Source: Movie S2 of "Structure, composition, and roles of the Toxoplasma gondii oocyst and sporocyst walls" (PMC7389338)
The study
A review of how the walls of the oocyst (the stage shed in cat faeces) and of the sporocysts inside it protect and transmit the parasite. A sporulated oocyst (about 11 × 13 µm) holds two sporocysts (about 6 × 8 µm), each containing four crescent-shaped sporozoites.

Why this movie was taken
To film oocysts in vitro under a chemical stimulus partly mimicking the host digestive tract. Three-month-old oocysts of the VEG strain were mildly sonicated, a treatment that usually gives microscopically intact oocysts plus a few free sporocysts (arrows), then placed in excystation fluid (recipe not in the text available). Single panel, greyscale transmitted light, 20x lens, no fluorescent marker. The printed clock, apparently seconds after adding the fluid, runs from 123 to 515 sec. Clips cropped from this recording have 1 s intervals with one 10 s gap; this file seems to repeat each image about three times. The scale bar length is not stated in the text available (10 µm in the cropped clips).

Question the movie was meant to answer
What happens to the oocysts, the free sporocysts and their contents in this fluid, and when?

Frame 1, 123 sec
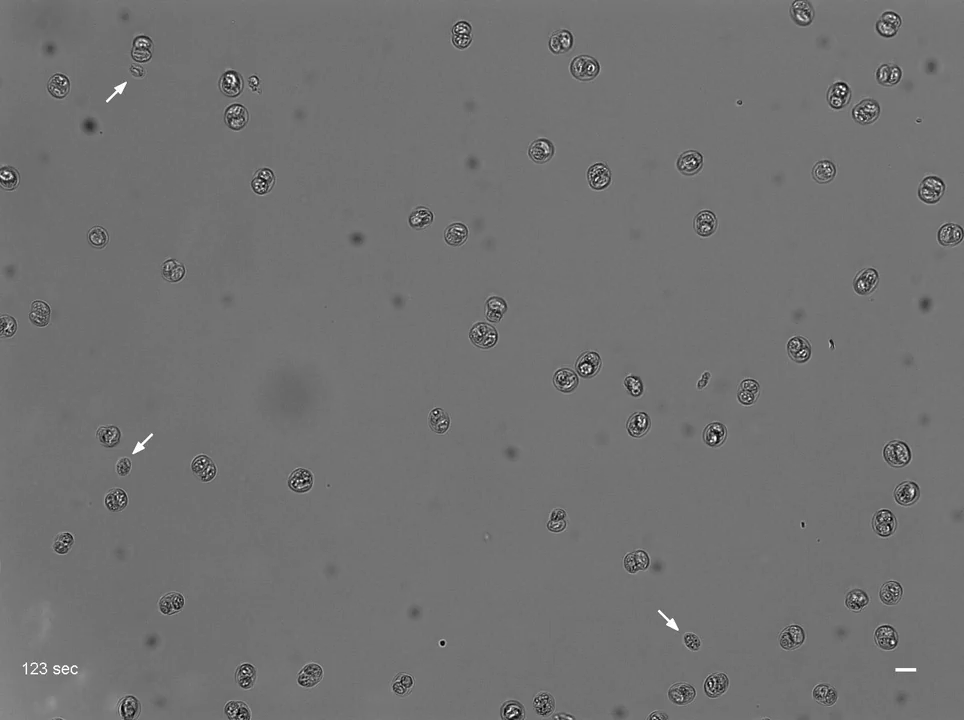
Each oocyst here is a dormant parasite package: an outer wall encloses two sporocysts, and each sporocyst wall encloses four sporozoites, the cells that invade the gut. From other work, the oocyst wall is a tough, layered barrier of cross-linked proteins, lipids and glucan that keeps out most chemicals. The sporocyst wall is built differently, from curved plates joined at sutures, and in related work bile salts and proteases make the plates separate and curl inward, freeing the sporozoites. The experiment asks which wall yields to digestive-like chemistry alone, with free sporocysts exposed directly and enclosed ones still shielded in the same fluid.

At 123 sec, most of the several dozen oocysts still hold their contents, with two granular sporocysts visible in many of them. Some walls are rounded with space around the sporocysts, while others fit tightly in a figure-eight outline, probably wall flexibility or partial collapse. The few free sporocysts, including the arrowed ones, presumably lost their oocyst wall during sonication. The lower two arrowed ones look compact and filled; the upper one is thinner and irregular, so it may already be altered. Individual sporozoites cannot be resolved reliably, and the first two minutes in fluid are unseen, so some response may already have begun.

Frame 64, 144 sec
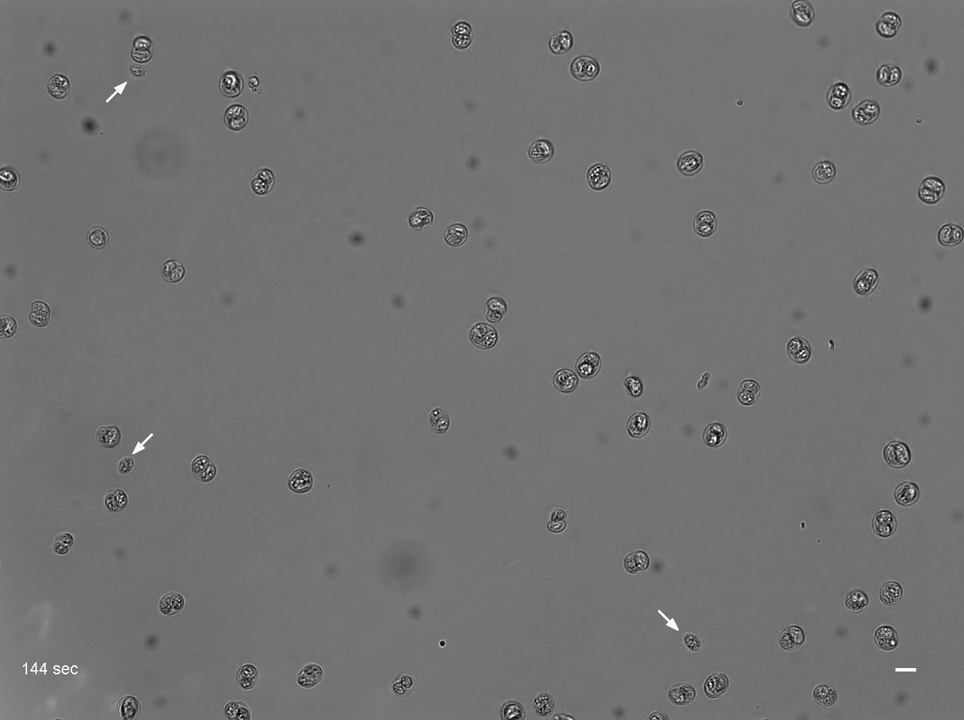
Sporozoites inside the exposed sporocysts are probably already moving, while every wall still holds. The lower right arrowed sporocyst keeps its place and its oval outline, yet its granular pattern rearranges from one second to the next. Most oocysts in the same field keep theirs fixed. Steady reshuffling inside a still outline is what stirring sporozoites would produce. Spinning about the long axis could imitate some of it.

The middle arrowed sporocyst, between two oocysts, also changes internal pattern while it tilts and shifts slightly over these 21 sec. Because it is loose, rolling and sporozoite movement cannot be separated there. The upper one changes outline slightly and is too small to read.

Most oocysts keep their walls and paired sporocysts unchanged. The exception is the large rounded oocyst touching a bell-shaped neighbour: the pattern in one of its two sporocysts shifts while the outer wall stays still. Its sporozoites may be stirring too, which would mean a stimulus is already reaching them through the wall, though a sporocyst rocking inside could look similar. No suture opens, no sporozoite escapes and no oocyst ruptures.

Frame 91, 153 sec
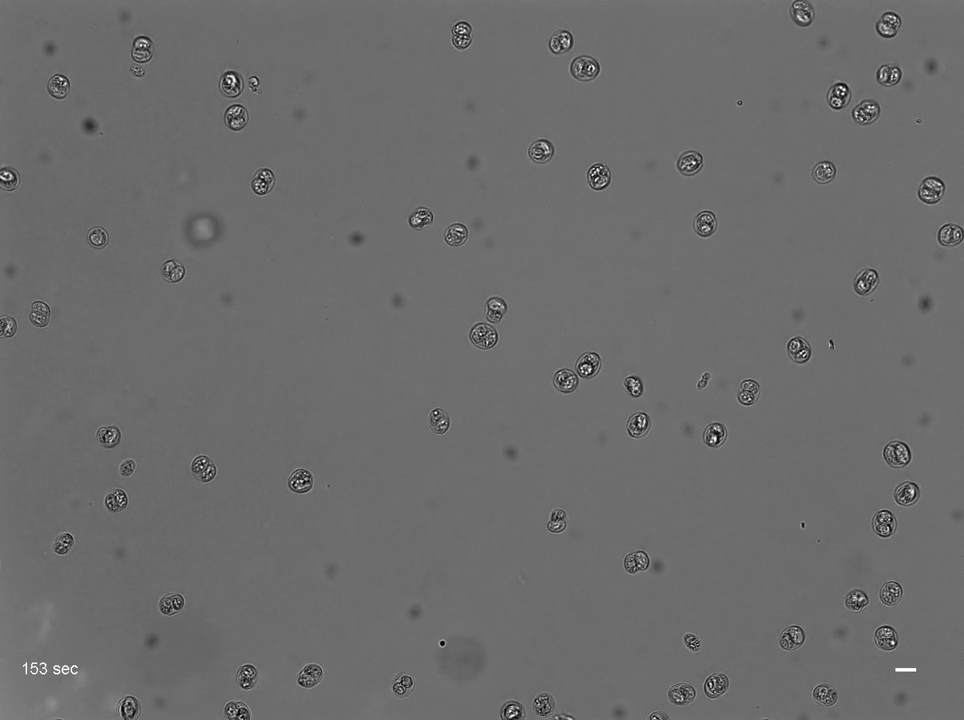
The walls of both stages still hold 153 sec after the fluid was added: no oocyst ruptures, no free sporocyst opens, and no sporozoite escapes over these 9 sec. Inside the walls, though, the parasites seem active. The lower right sporocyst stays put with the same outline while its granules keep rearranging, and one sporocyst in the large oocyst touching the bell-shaped neighbour does the same. The contents of most other oocysts do not move, so refocusing or drift of the field is an unlikely cause.

The middle sporocyst remains a small, filled body that shifts only slightly between its two oocysts, with no lasting collapse of its outline. Out-of-focus material above the settled parasites drifts steadily in roughly the same direction. Weak flow could therefore nudge or roll this light, unattached sporocyst, and its earlier change of shape need not mean wall loosening.

If the fluid is acting on the sporocyst sutures, it has not yet produced an opening visible at this magnification. Activation of the sporozoites appears to come before any visible wall failure.

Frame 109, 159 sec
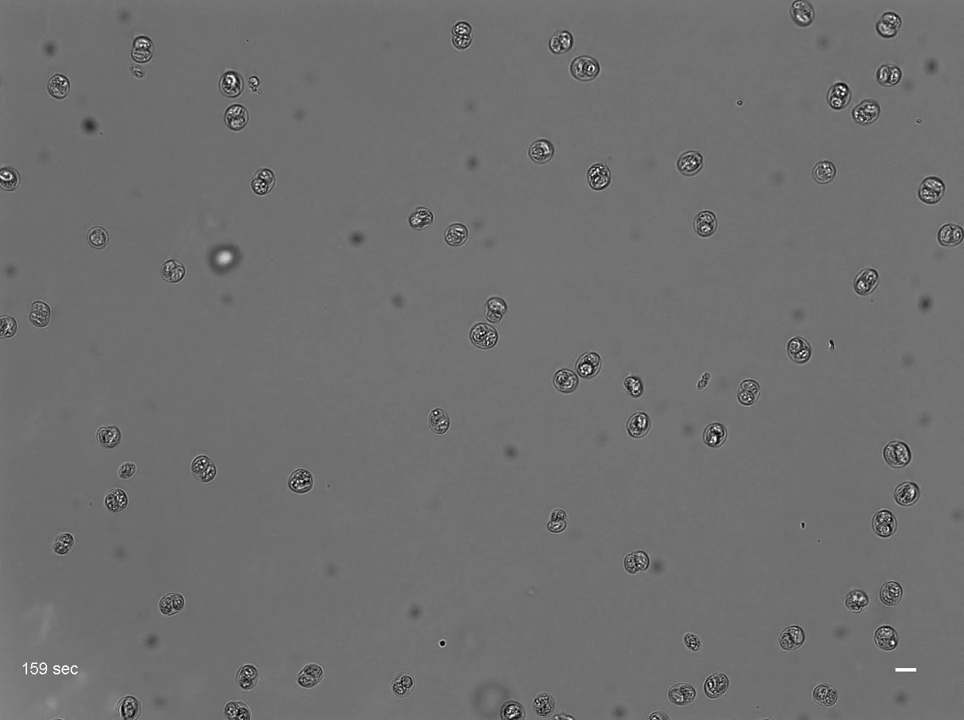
The walls still contain the parasites at 159 sec: the settled oocysts keep their outlines, and no sporozoite comes out of a free sporocyst. The middle sporocyst tilts a little further and shifts by only a small fraction of its length, still compact and granular. The upper one looks flatter and less distinct, which could mean early wall change or simply a different profile as it turns. The lower right one keeps its outline while its contents go on rearranging, probably sporozoites stirring inside a closed wall.

The clearest movement outside the walls is passive. Two suspended bodies drift the same way while their blurred rings tighten and one sharpens, so they are approaching the focal plane, probably sinking. They may be oocysts or sporocysts still settling, though neither is identifiable yet. The blurrier one travels farther, as expected if flow is faster away from the surface where the others rest. The middle sporocyst's slow shift in roughly the same direction supports nudging by weak flow over active escape.

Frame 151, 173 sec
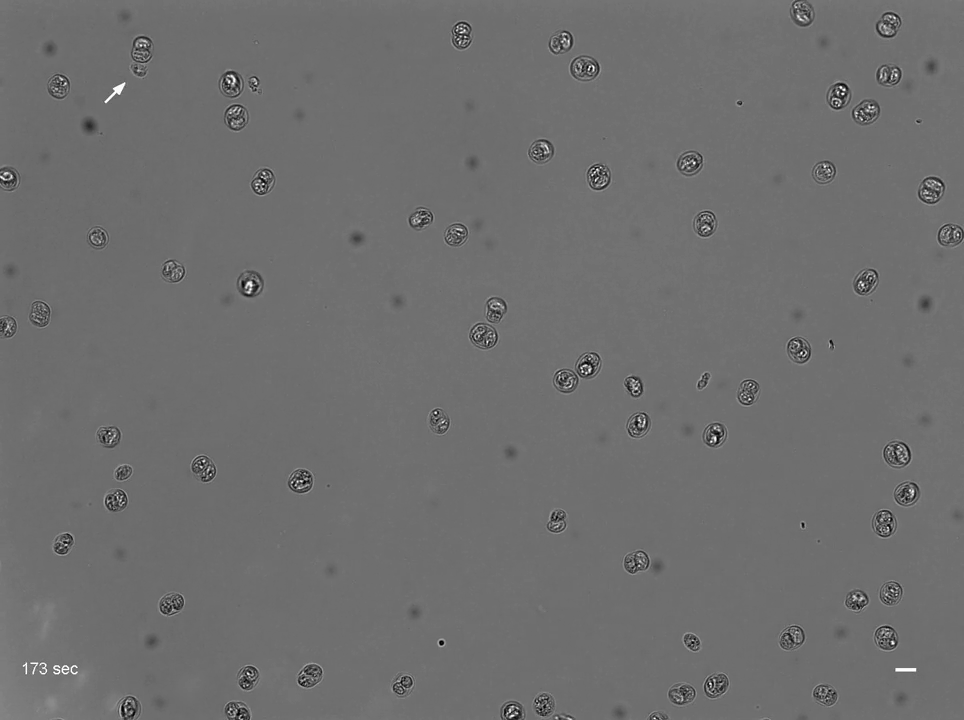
The oocyst walls all remain intact at 173 sec. The sharper of the two drifting bodies is now recognisable as an oocyst: its diffuse bright centre resolves into a rounded wall around granular contents, and its sideways travel slows. That fits an oocyst sinking through weak flow toward the surface, so its change in appearance is focus, not a reaction to the fluid.

The free sporocysts keep changing without opening. The upper one, newly arrowed beside its oocyst, looks rounder and better defined than at 159 sec, so its earlier flatness was probably a turned profile rather than wall collapse; brief refocusing of the whole field adds to these changes. The middle one turns and creeps gradually against the oocyst's sideways drift, which weakens my claim that flow alone moved it. Sporozoites stirring against its wall could contribute, because the lower right sporocyst, which does not move, shows the same continual rearrangement of its contents. The large oocyst touching the bell-shaped neighbour also shifts its internal pattern inside a still wall. Single sporozoites are not resolved in either. If the fluid is loosening the sutures, the walls still contain the parasites.

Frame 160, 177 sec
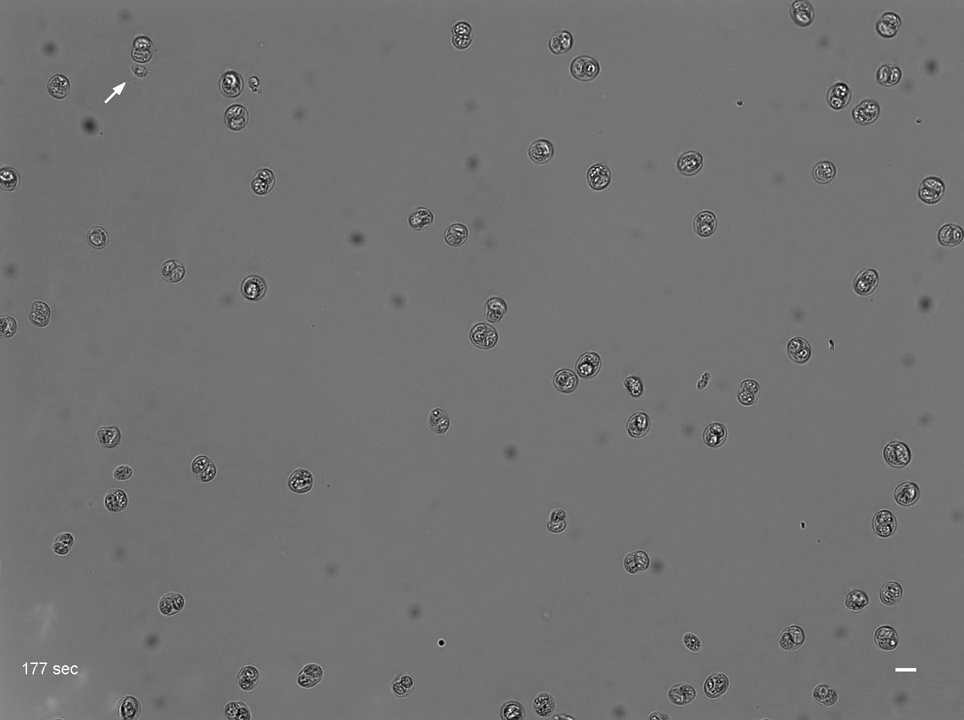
The arrowed upper sporocyst may be starting to respond at its wall. Beside its unchanged oocyst, it goes from rounded and well defined at 173 sec to slightly flatter and fainter at 177 sec. If its sutures were starting to give, loss of shape and contrast would be expected. However, it has flattened and recovered before, so rolling or a small focus shift explains this just as well. No separated plate or emerging sporozoite is resolved.

The middle sporocyst swings from oblique to nearly level while staying compact and granular, which is rotation without visible release. The lower right one keeps its closed outline while its contents continue to shift, probably moving sporozoites.

The descending oocyst keeps creeping and sharpens further, its central glare giving way to granular contents inside a continuous wall. It is still settling into focus, with no sign of reacting to the fluid. The other oocysts hold their shape, so nearly three minutes of exposure has ruptured none of those in view.

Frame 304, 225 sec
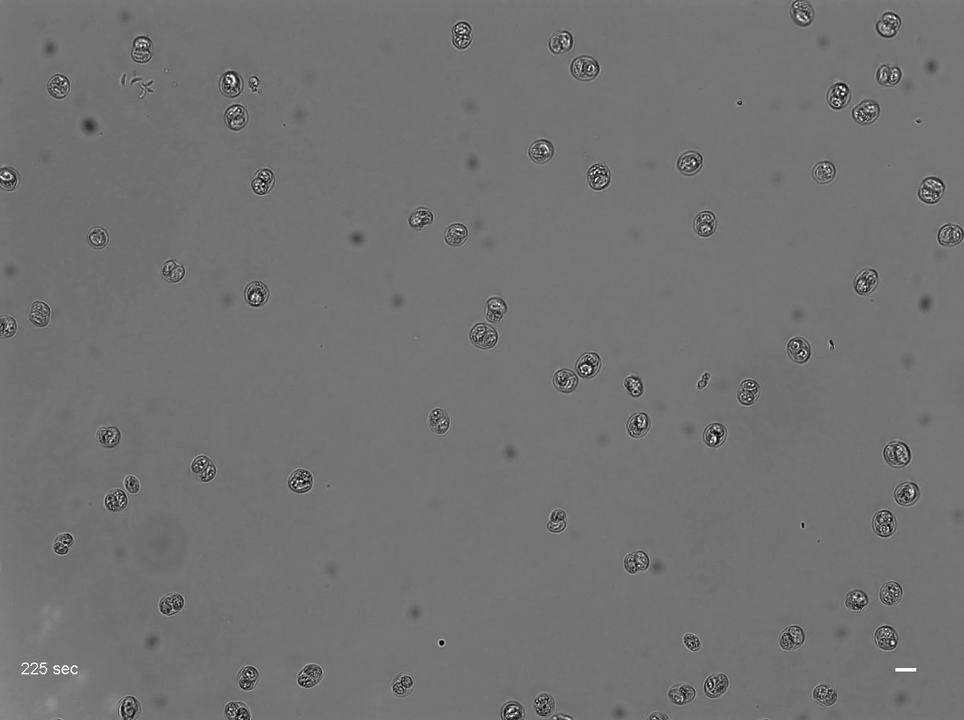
The upper free sporocyst opens, giving this field's first visible excystation. It is still a closed oval at 180 sec; by 181-182 sec slender bodies push out of one end, and by 184 sec two crescents lie side by side at the mouth of a pale, elongated sleeve. The crescents have the size and shape of sporozoites, and the sleeve is probably the collapsing sporocyst wall with the others still inside. Opening thus takes about two seconds, as expected if sutures fail abruptly. Dispersal is far slower: further crescents come free along the sleeve between about 200 and 225 sec, when several separate crescents lie around thinner remnants. The pieces spread apart rather than drift together, which suggests sporozoite movement, though recoiling plates could contribute.

The flattening at 177 sec, which I attributed equally to rolling, may have been the wall starting to yield.

The middle sporocyst swings upright and moves against the oocyst below it, still closed. The lower right one also stays closed, although its contents keep rearranging, so exposed sporocysts open asynchronously. No oocyst ruptures, including the one beside the opened sporocyst. The contents of the large oocyst touching the bell-shaped neighbour continue to shift, so an unbroken outer wall may not keep the stimulus out.

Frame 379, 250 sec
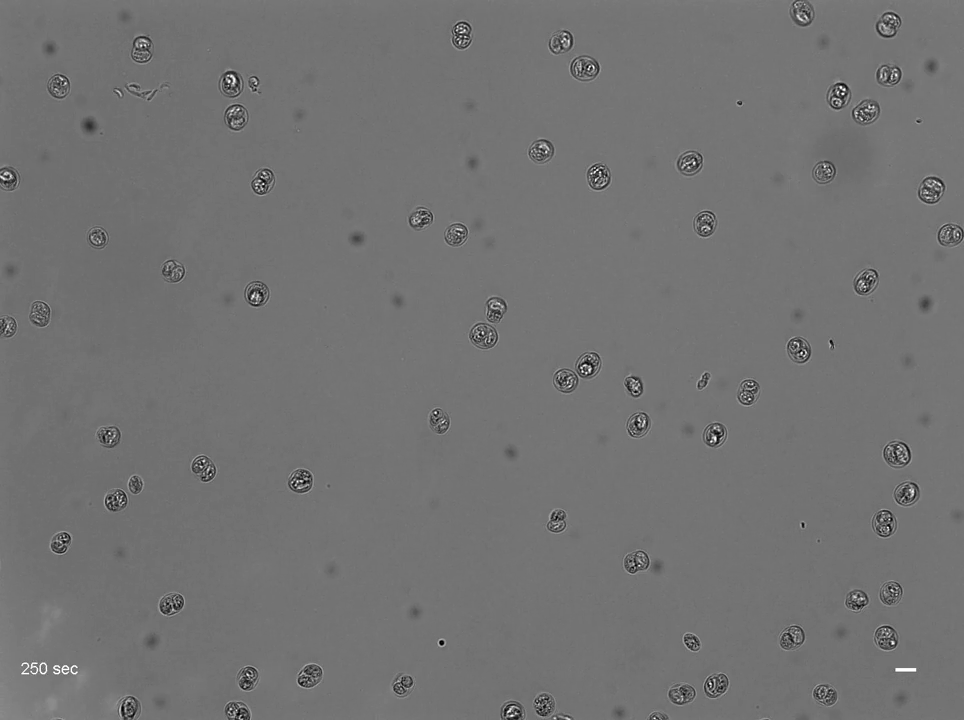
The contents of the opened sporocyst keep moving apart, as expected of sporozoites that have become motile once freed. The slender, curved bodies regroup every few seconds, at one point forming an arc. By 250 sec, the group stretches from about one and a half to just over two oocyst widths, with a short curved body at one end and longer thin ones at the other. They separate in opposite directions, while a suspended ring, probably another settling oocyst or sporocyst, drifts steadily one way across the spreading axis and out of view. Flow alone therefore explains the spread poorly, although recoiling wall plates may be mixed in. In other work, *Toxoplasma* zoites glide on surfaces, but no continuous path can be followed here.

The middle sporocyst tips and edges slightly away from its oocyst, still filled and closed. The lower right one is closed too, with contents that keep shifting. Inside the large oocyst touching the bell-shaped neighbour, the pattern changes strongly while two sporocysts can still be made out, so its sporozoites are probably stirring within closed sporocysts. Open release remains limited to one exposed sporocyst, and no outer wall ruptures.

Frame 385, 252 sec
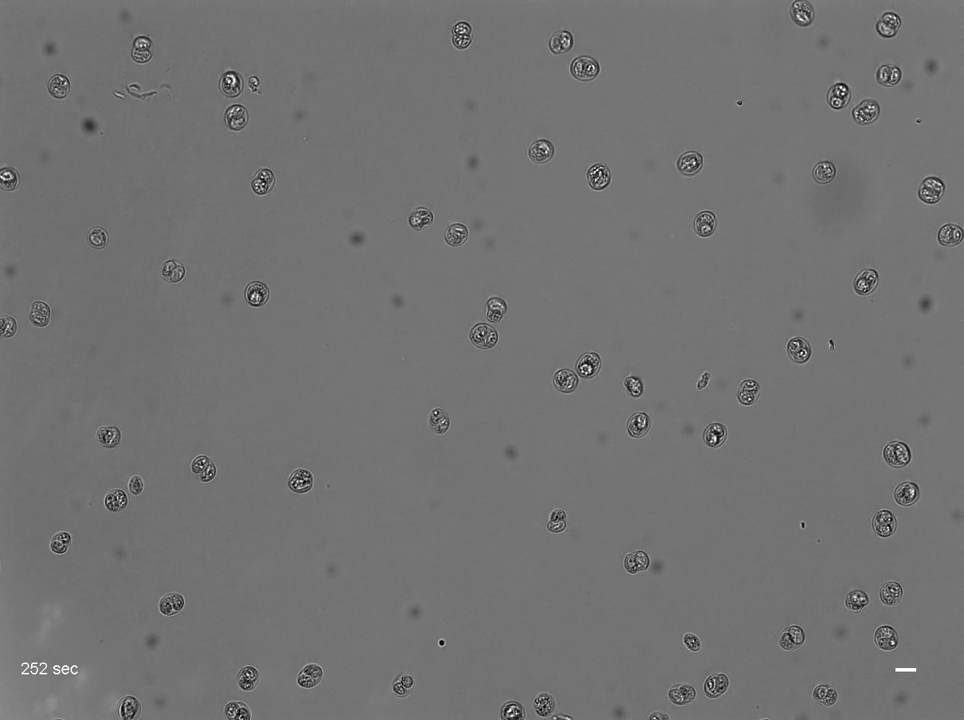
The freed bodies, probably sporozoites, keep changing pose over these two seconds but do not travel farther apart. The short body at one end swings from oblique to nearly level, and the middle pieces go from an open V to a flatter, wavy line, while the whole group still spans just over two oocyst widths. A strongly defocused suspended body drifts across the axis of spread, so flow is a poor explanation for these local turns. Flexing or pivoting of live sporozoites would fit, but thin wall plates tilting through focus could look similar, and no body makes clear forward progress. Gliding is therefore still unproven.

The middle sporocyst stays filled and closed with no more than a tiny shift, and the lower right one stays closed while its contents rearrange slightly. Over a minute after the first sporocyst opened, the other arrowed ones have not followed, which suggests that individual sporocyst walls differ in how readily they yield. All oocysts in view remain unruptured.

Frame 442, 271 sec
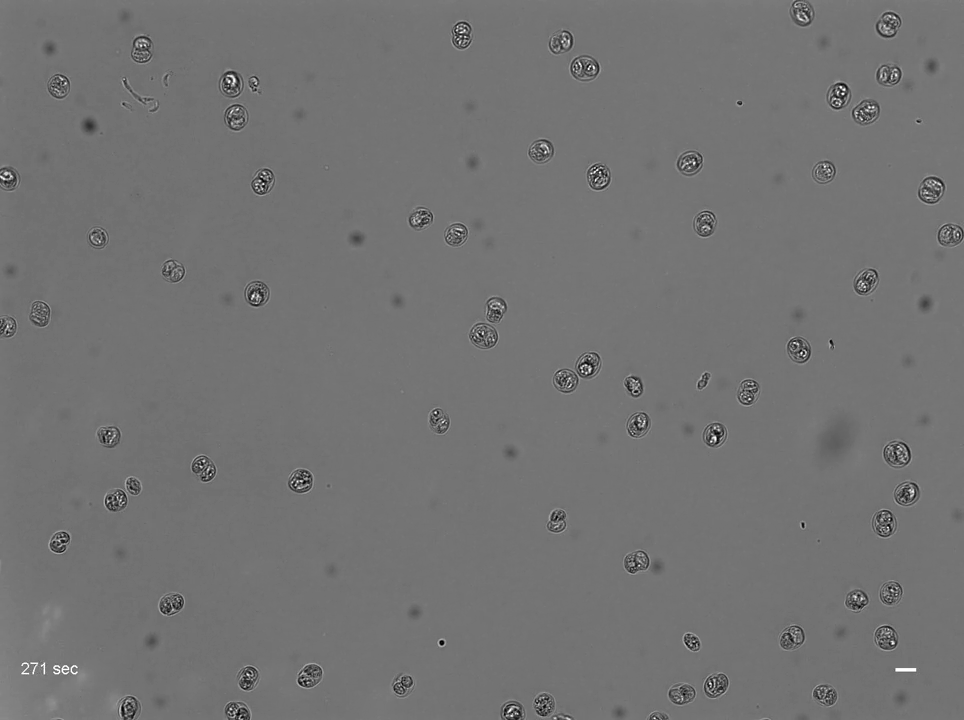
The opened sporocyst's contents keep rearranging, though without further dispersal. Between about 255 and 265 sec the middle pieces swing into a steep, curved line, which then largely persists, and the group still spans roughly two oocyst widths. The short end body and the thin curved one at the other end shift in opposite directions, the latter against the drift of a suspended body that sharpens as it probably settles. Uniform flow explains this poorly, so live, flexing or pivoting sporozoites remain likely. However, the curved line is longer than an oocyst is wide, whereas sporozoites are known to be only about 6-8 µm long. It is probably several bodies end to end, or includes unfurled wall material. Gliding is still not shown.

The middle sporocyst tilts and edges slightly toward its oocyst, still filled and closed, and the lower right one shows no opening. No oocyst ruptures, so release stays limited to one exposed sporocyst.

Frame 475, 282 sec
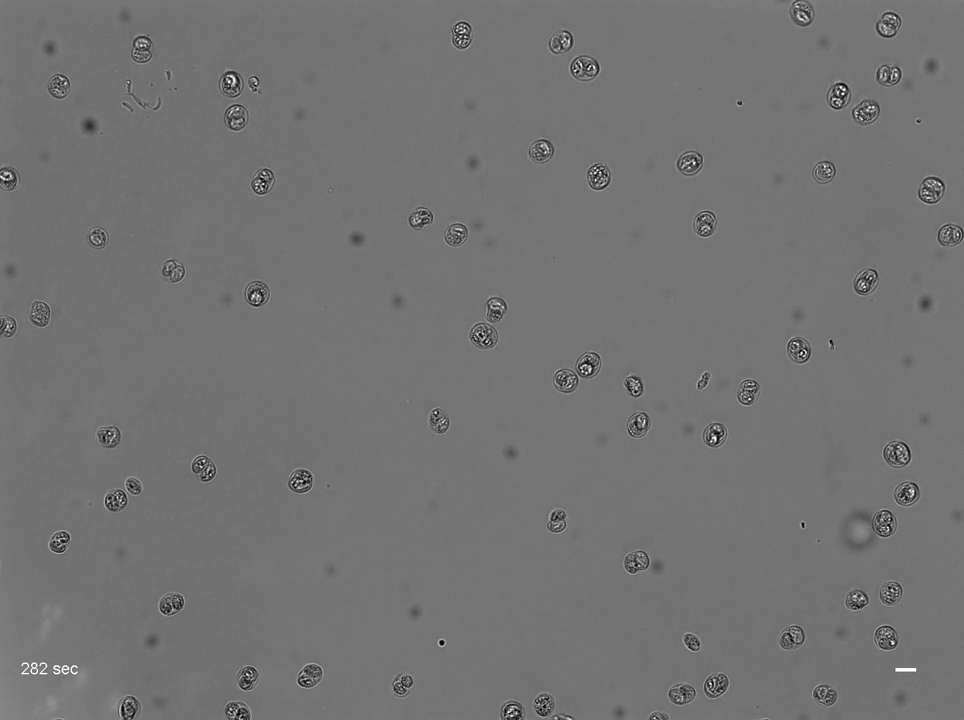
A sporocyst opens inside an intact oocyst. In the large rounded oocyst touching the bell-shaped neighbour, two rounded sporocysts are still distinct at about 276 sec. Elongated bright streaks then sweep across one of them at about 279-281 sec, its outline disappears, and slender contents spread along that side of the oocyst. This is what sporozoites bursting from an enclosed sporocyst should look like, and mere rocking would not erase the outline. The outer wall stays whole, so it traps the freed parasites while apparently letting through whatever triggers opening.

In the group released outside, three crescents about 6-7 µm long, the size of sporozoites, now lie clear of a longer line. That line persists at about 19 µm, so it is more than one body. Its thin, jagged part is probably sporocyst wall, with a thicker curved piece at one end that could be the fourth sporozoite. No body makes sustained forward progress, so gliding remains unproven.

The middle and lower right sporocysts stay closed, the latter with contents still rearranging. Another suspended body drifts past and resolves from a blur into a ring, probably an oocyst or sporocyst settling.

